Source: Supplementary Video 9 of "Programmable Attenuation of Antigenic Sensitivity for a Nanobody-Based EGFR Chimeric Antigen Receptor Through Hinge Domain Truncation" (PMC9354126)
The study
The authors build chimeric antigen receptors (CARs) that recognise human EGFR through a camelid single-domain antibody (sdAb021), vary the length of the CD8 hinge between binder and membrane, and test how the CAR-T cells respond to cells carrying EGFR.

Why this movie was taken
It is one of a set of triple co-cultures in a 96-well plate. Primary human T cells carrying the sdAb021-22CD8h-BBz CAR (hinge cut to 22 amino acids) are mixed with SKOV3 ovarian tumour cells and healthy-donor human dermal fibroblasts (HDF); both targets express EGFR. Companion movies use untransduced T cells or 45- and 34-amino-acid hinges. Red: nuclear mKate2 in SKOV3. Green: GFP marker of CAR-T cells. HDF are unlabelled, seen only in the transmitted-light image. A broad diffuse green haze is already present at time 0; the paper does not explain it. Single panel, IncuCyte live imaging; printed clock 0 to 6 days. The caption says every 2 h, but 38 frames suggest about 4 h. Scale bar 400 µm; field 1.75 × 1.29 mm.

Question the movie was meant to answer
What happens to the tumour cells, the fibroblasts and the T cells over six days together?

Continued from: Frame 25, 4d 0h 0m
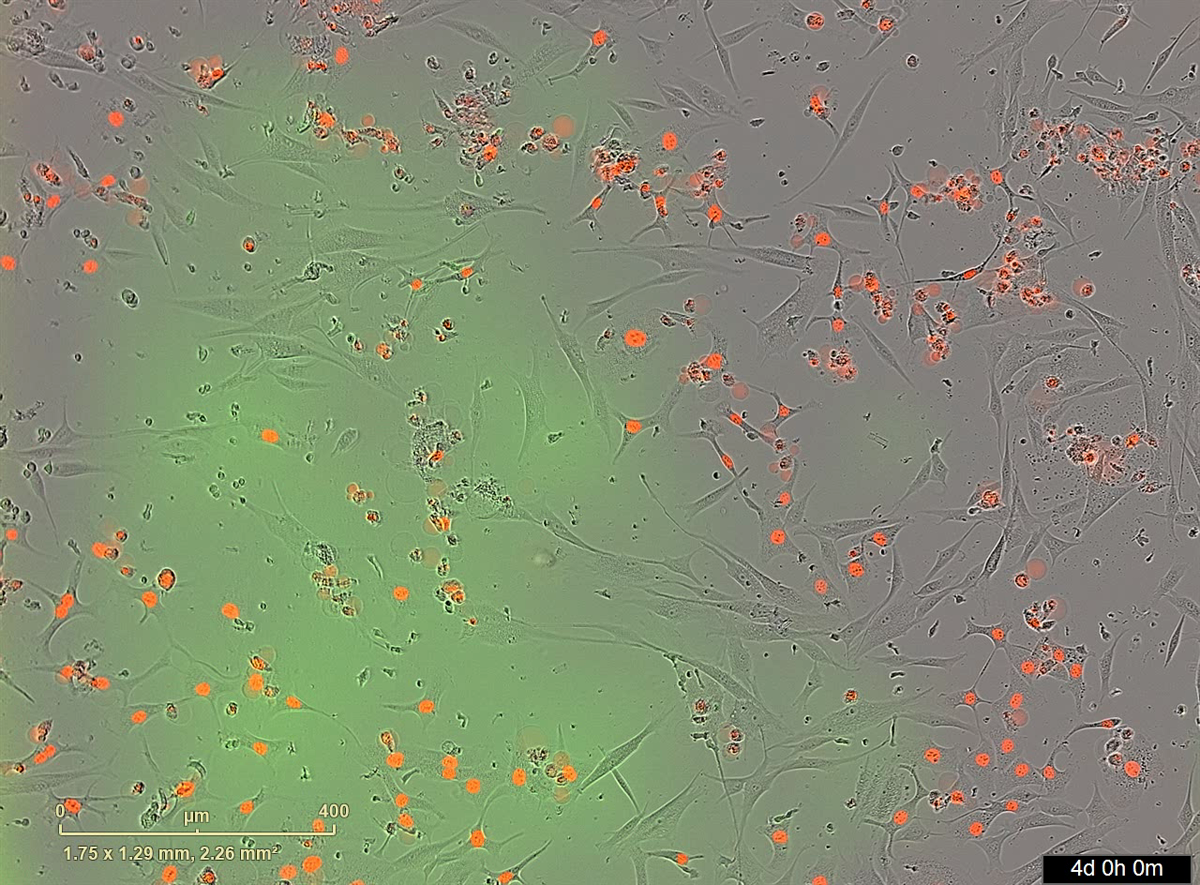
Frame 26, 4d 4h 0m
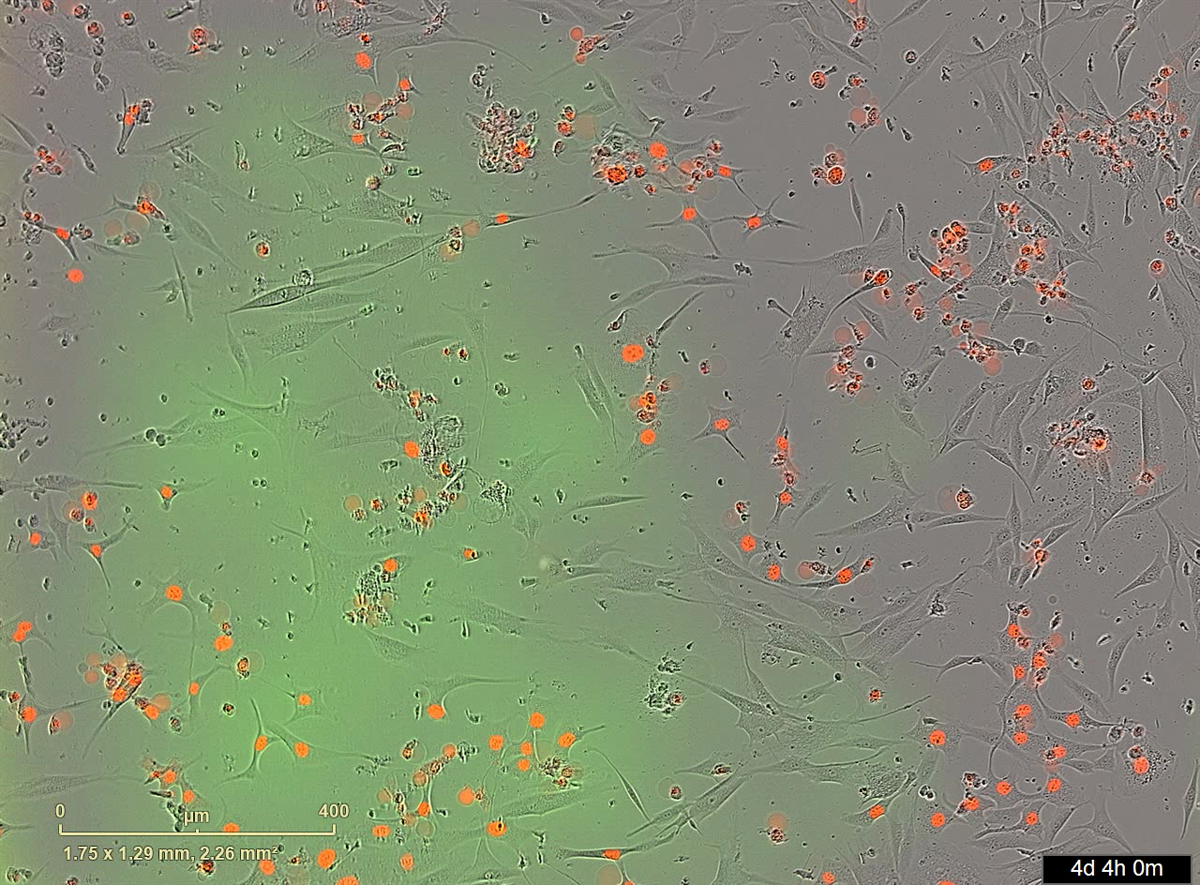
SKOV3 cells that had narrowed are now dying, so retraction may be an early stage of the tumour cells' failure. In the right-central group, the two narrow cells with a small dark body between them are no longer recognisable. Condensed mKate2-positive bodies and pale balloons lie nearby, and one tumour cell there has drawn up into a bright-rimmed head with a thin tail. Loss of adhesion followed by caspase-driven contraction fits. The body between them makes T-cell contact plausible, but the hit itself falls between frames. Other narrow and star-shaped cells still have intact nuclei, so narrowing does not guarantee death within hours.

Death is also reaching the remaining reserves. A lower-left cluster now carries several mKate2 balloons around condensed nuclei, and fragments persist at the upper edge of the lower-right group, though both populations keep many flat cells.

Most fibroblasts stay long and spread through the cleared areas. One pale, granular unlabelled cell in the right-central gap could be an injured fibroblast, but a tumour cell that has lost mKate2 also fits.

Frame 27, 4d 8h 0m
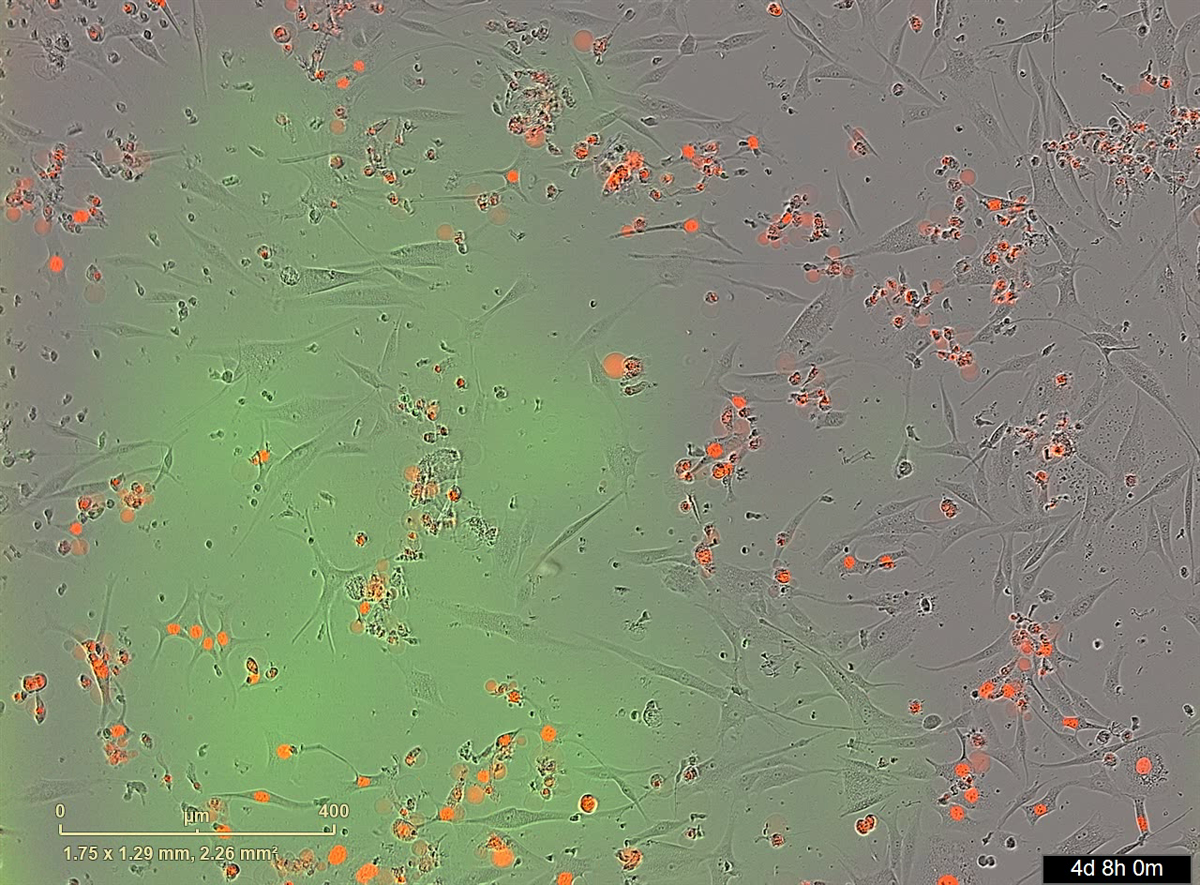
The SKOV3 population is down to about a third of its peak, after a day in which loss has outrun division, and its last reserves are now shrinking too. The lower-right group drops from about fourteen intact nuclei to a dozen or fewer, while speckled remnants and balloons spread along its upper edge. Among the lower-left cells, fragments replace several separate nuclei, although a short row of four intact nuclei persists above them, from either division or regrouping. The upper-right and right-central groups have almost no smooth nuclei left.

Near the centre, a small tumour group is reduced to one condensed body beside a large mKate2-filled balloon, suggesting nuclear breakdown and membrane swelling within four hours. One of two neighbouring star-shaped cells has probably become the fragment cluster nearby; the other stretches but keeps its nucleus. The cell drawn into a head with a thin tail has probably fragmented too, supporting retraction as an early step in some deaths. Small bodies touch many remnants, but T-cell attack remains unresolved.

Most fibroblasts stay spread. One unlabelled cell in the right-central gap has a rounded, bright-rimmed body and a long tail, so it may be an injured fibroblast or one retracting as it migrates.

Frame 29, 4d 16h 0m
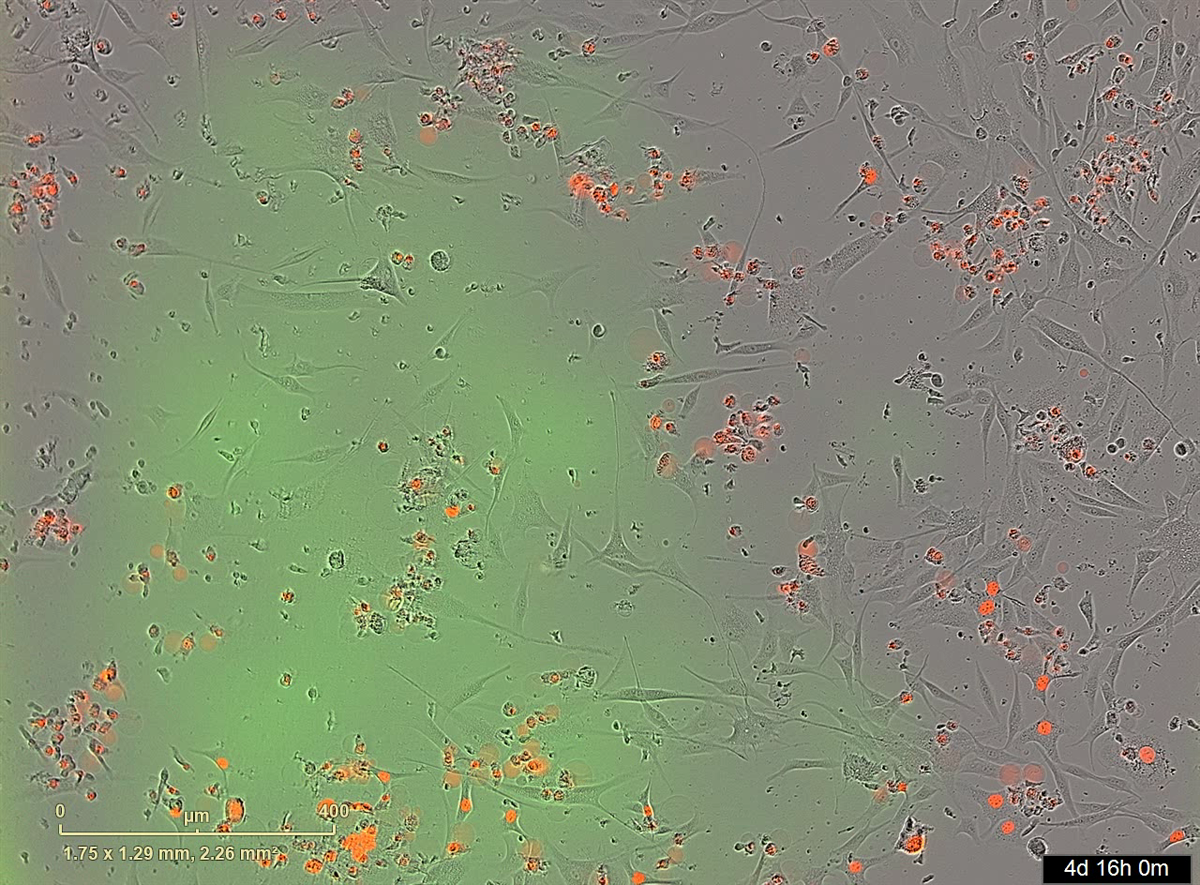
SKOV3 death now nearly clears several tumour groups, as the last flat cells in them fail. In the right-central group, the remaining smooth nuclei are mostly lost within four hours and finally give way to a tight cluster of speckled, condensed mKate2-positive bodies. The isolated pair below also disappears. In the lower left, the row of four loosens by 108 hours, then leaves fragments and fading balloons, so its survival was only a delay. Among the lower-right cells, about seven smooth nuclei persist, and a star-shaped cell at the upper right keeps its nucleus despite attached small bodies.

Small bodies lying well away from any corpse are now more than twice as common as in the first two and a half days, and many are polarised or elongated like crawling lymphocytes. T-cell expansion during the killing phase is therefore likely, though some scattered debris must be among them, and single attacks remain unresolved.

An unlabelled cell in the right-central gap narrows to a dark body with three thin arms, then collapses into blebs, and the bright-rimmed cell below it ends as a granular clump, as adhesion loss followed by apoptosis would produce. These are probably fibroblasts, although reporter-negative tumour cells still fit. Many other fibroblasts remain spread, so sparing looks substantial but incomplete.

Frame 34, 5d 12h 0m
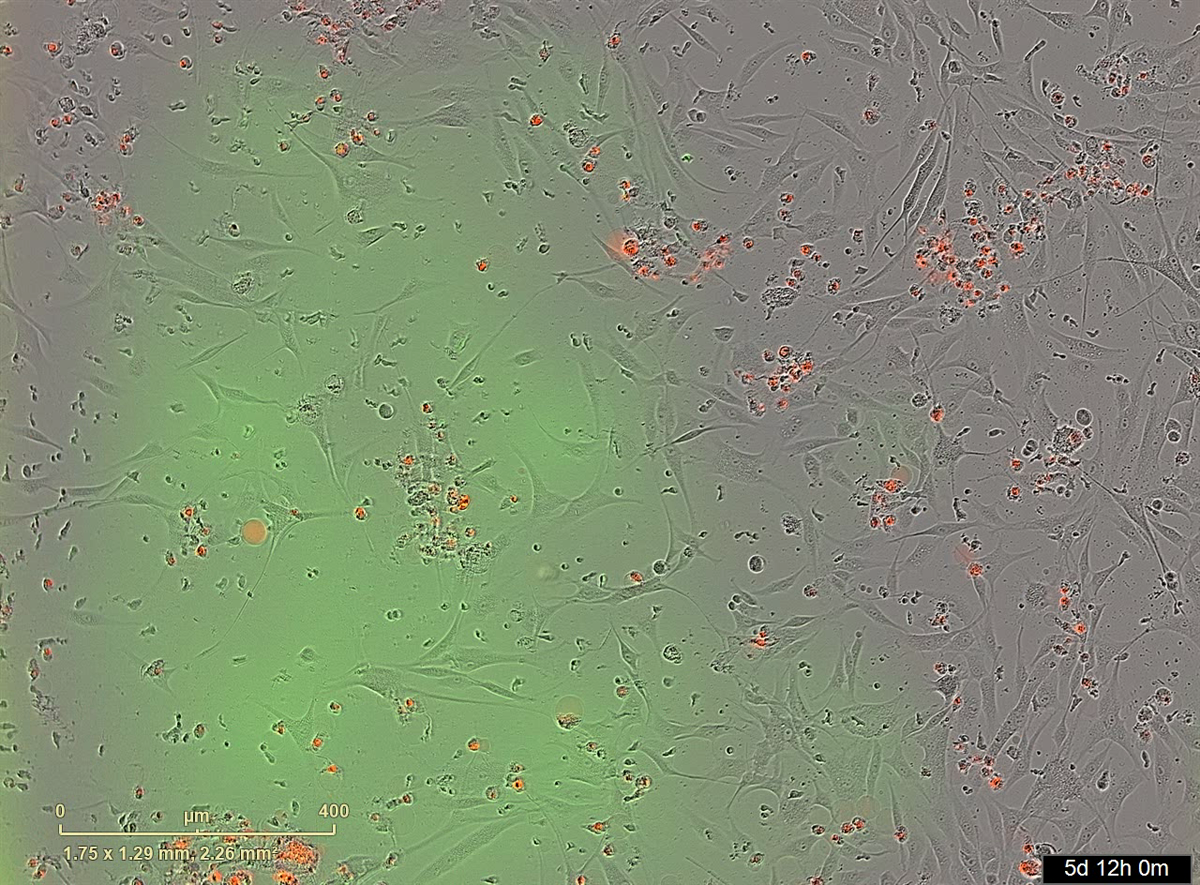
The SKOV3 population is now close to eliminated in this field, while a living fibroblast layer takes over the cleared ground. The last well-populated reserves fail mostly within the first 8–12 hours: the lower-right group's smooth mKate2 nuclei become speckled, ballooned remnants, and the lower-left cluster breaks up and largely disappears. Afterward, change slows as few intact targets remain. The surviving mKate2 is mainly in condensed bodies and smears, so it marks corpses; a dense clump at the lower edge could still hide survivors. In the companion well with untransduced T cells, SKOV3 nuclei keep multiplying throughout this period, so the loss here most likely needs the CAR.

Unlabelled spindle cells fill the right-central gap, through migration, division or both. Their spread shape and gain argue against general toxicity and make the earlier possible fibroblast deaths look exceptional, although reporter-negative tumour cells could be among them. Debris clumps shift and compact, perhaps pulled by crawling fibroblasts.

Probable T cells become clearly more numerous even as targets run out: isolated small bodies reach over four times their starting number, many of them polarised. They stay dispersed, without large clusters. A few compact or elongated bodies at 128–132 hours are GFP-bright and free of mKate2, so they are probably motile CAR-T cells.

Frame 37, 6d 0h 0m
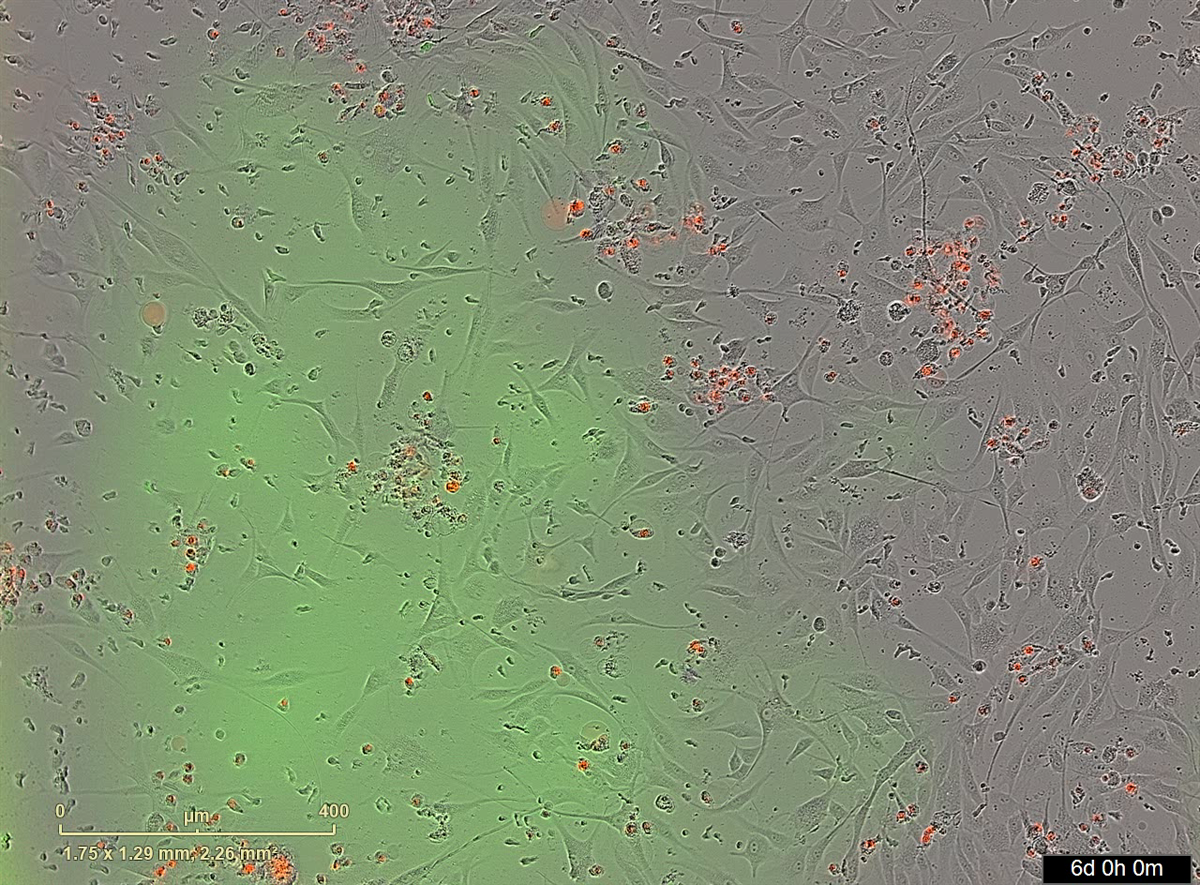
The tumour-killing phase has largely run out of intact targets, and fibroblasts now dominate the field. Almost all visible mKate2 is in speckled, condensed bodies or faint smears, with no smooth-nucleated SKOV3 island regrowing. A mKate2-positive clump at the lower edge is still too dense to rule out survivors. One smooth, tinged balloon drifts a long way between frames, so it is probably a detached ghost of a dead cell.

Unlabelled spindle and branched cells further fill the right-central gap through migration, division or both. The central corpse cluster shifts and packs against a branched fibroblast, consistent with traction gathering debris. Broad, granular cells among them could be taking up debris, or be stressed or senescent.

Probable T cells persist and keep increasing, still scattered between the fibroblasts without large clusters. Several elongated bodies carry GFP at 136 and 144 hours, each time in new places, as expected of crawling CAR-T cells. They touch or lie beside fibroblasts that stay spread, so contact alone does not kill these cells.

Over six days, SKOV3 cells first multiplied, then were nearly eliminated while most fibroblasts persisted. In the companion well with the 45-amino-acid hinge, both targets are gone by this time and T cells form large clusters, so the short hinge appears to spare the fibroblasts, consistent with a need for higher EGFR density.

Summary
The sdAb021 CAR should fire its 4-1BB and CD3ζ domains when enough EGFR is engaged, prompting T cells to release perforin, granzymes and cytokines. SKOV3 cells first attach and spread (0–20 h), then divide faster than they die, so that intact mKate2-positive nuclei rise more than threefold to a peak of about 170–180. From about 2d 16h death gathers in particular islands and division only balances it; from about 3d 8h the population shrinks, fastest between 3d 16h and 3d 20h. About a third of the peak remains at 4d 8h and almost none at 5d. Tumour cells round or narrow, their nuclei condense and fragment, and mKate2 spreads into swollen balloons, consistent with apoptosis followed by membrane failure. Most unlabelled, probable fibroblasts stay spread and motile, and fill the cleared ground by day 6. Probable T cells stay few until about day 3, then increase several-fold, scattered and without large clusters. In the companion well with untransduced T cells, SKOV3 nuclei instead rise about tenfold, so the killing here most likely depends on the CAR, although no individual attack is resolved.

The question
The movie answers most of it. Tumour cells: they multiply through 2d 16h, hold level to about 3d 8h, and are nearly eliminated by 5d, though a dense clump at the lower edge could hide survivors. Fibroblasts: most survive and their layer thickens between 4d 0h and 6d 0h, despite two or three possible deaths around 3d 20h–4d 16h. T cells: isolated small bodies rise from about 80 to about 500, mostly after day 3, and a few elongated ones carry GFP late on. Debris inflates that count, and the GFP haze cannot help, because it looks the same in the untransduced well.

The companion wells show what the hinge changes. With 45 amino acids, tumour cells begin to fall by about 2 d and are gone by about 4 d, T cells form large clusters, and almost no spread fibroblast is left at day 6. With 34 amino acids, tumour cells are cleared by about 5 d and the remaining fibroblasts are sparse and stretched among many T cells. Only the 22-amino-acid well combines tumour clearance with a dense fibroblast layer. That fits a higher EGFR threshold, and in other work spacer changes did tune another EGFR CAR's response to antigen density (PMC6925027). These are single fields, and EGFR was not measured in them.

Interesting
1. SKOV3 numbers turn down only after about 3 days here, against less than 2 days with the 45-amino-acid hinge, although starting numbers are similar. A shorter hinge may trigger fewer T cells per contact, so killing may wait for expansion. The delay is clear; its cause is not. Vary the T-cell dose, and track brightly labelled T cells every few minutes with a calcium reporter.

2. Many tumour cells retract, fragment and then balloon with mKate2. Secondary necrosis is likely, but granzyme B can cleave gasdermin E in other tumour cells (PMC10830654), so pyroptosis is possible. The sequence is fairly sure, its mechanism unknown. Combine caspase-3/7 and membrane-integrity dyes with gasdermin E knockout, and perforin-deficient T cells.

3. The unlabelled layer becomes denser as tumour cells vanish. Fibroblasts also thicken in the untransduced well, where tumour cells persist, so much of this may be ordinary growth; freed space, debris or T-cell cytokines could add to it, and reporter-negative SKOV3 could hide there. The gain is fairly sure, its composition uncertain. Label fibroblasts, stain for tumour and fibroblast markers and EGFR, measure EdU uptake, and block interferon-γ.

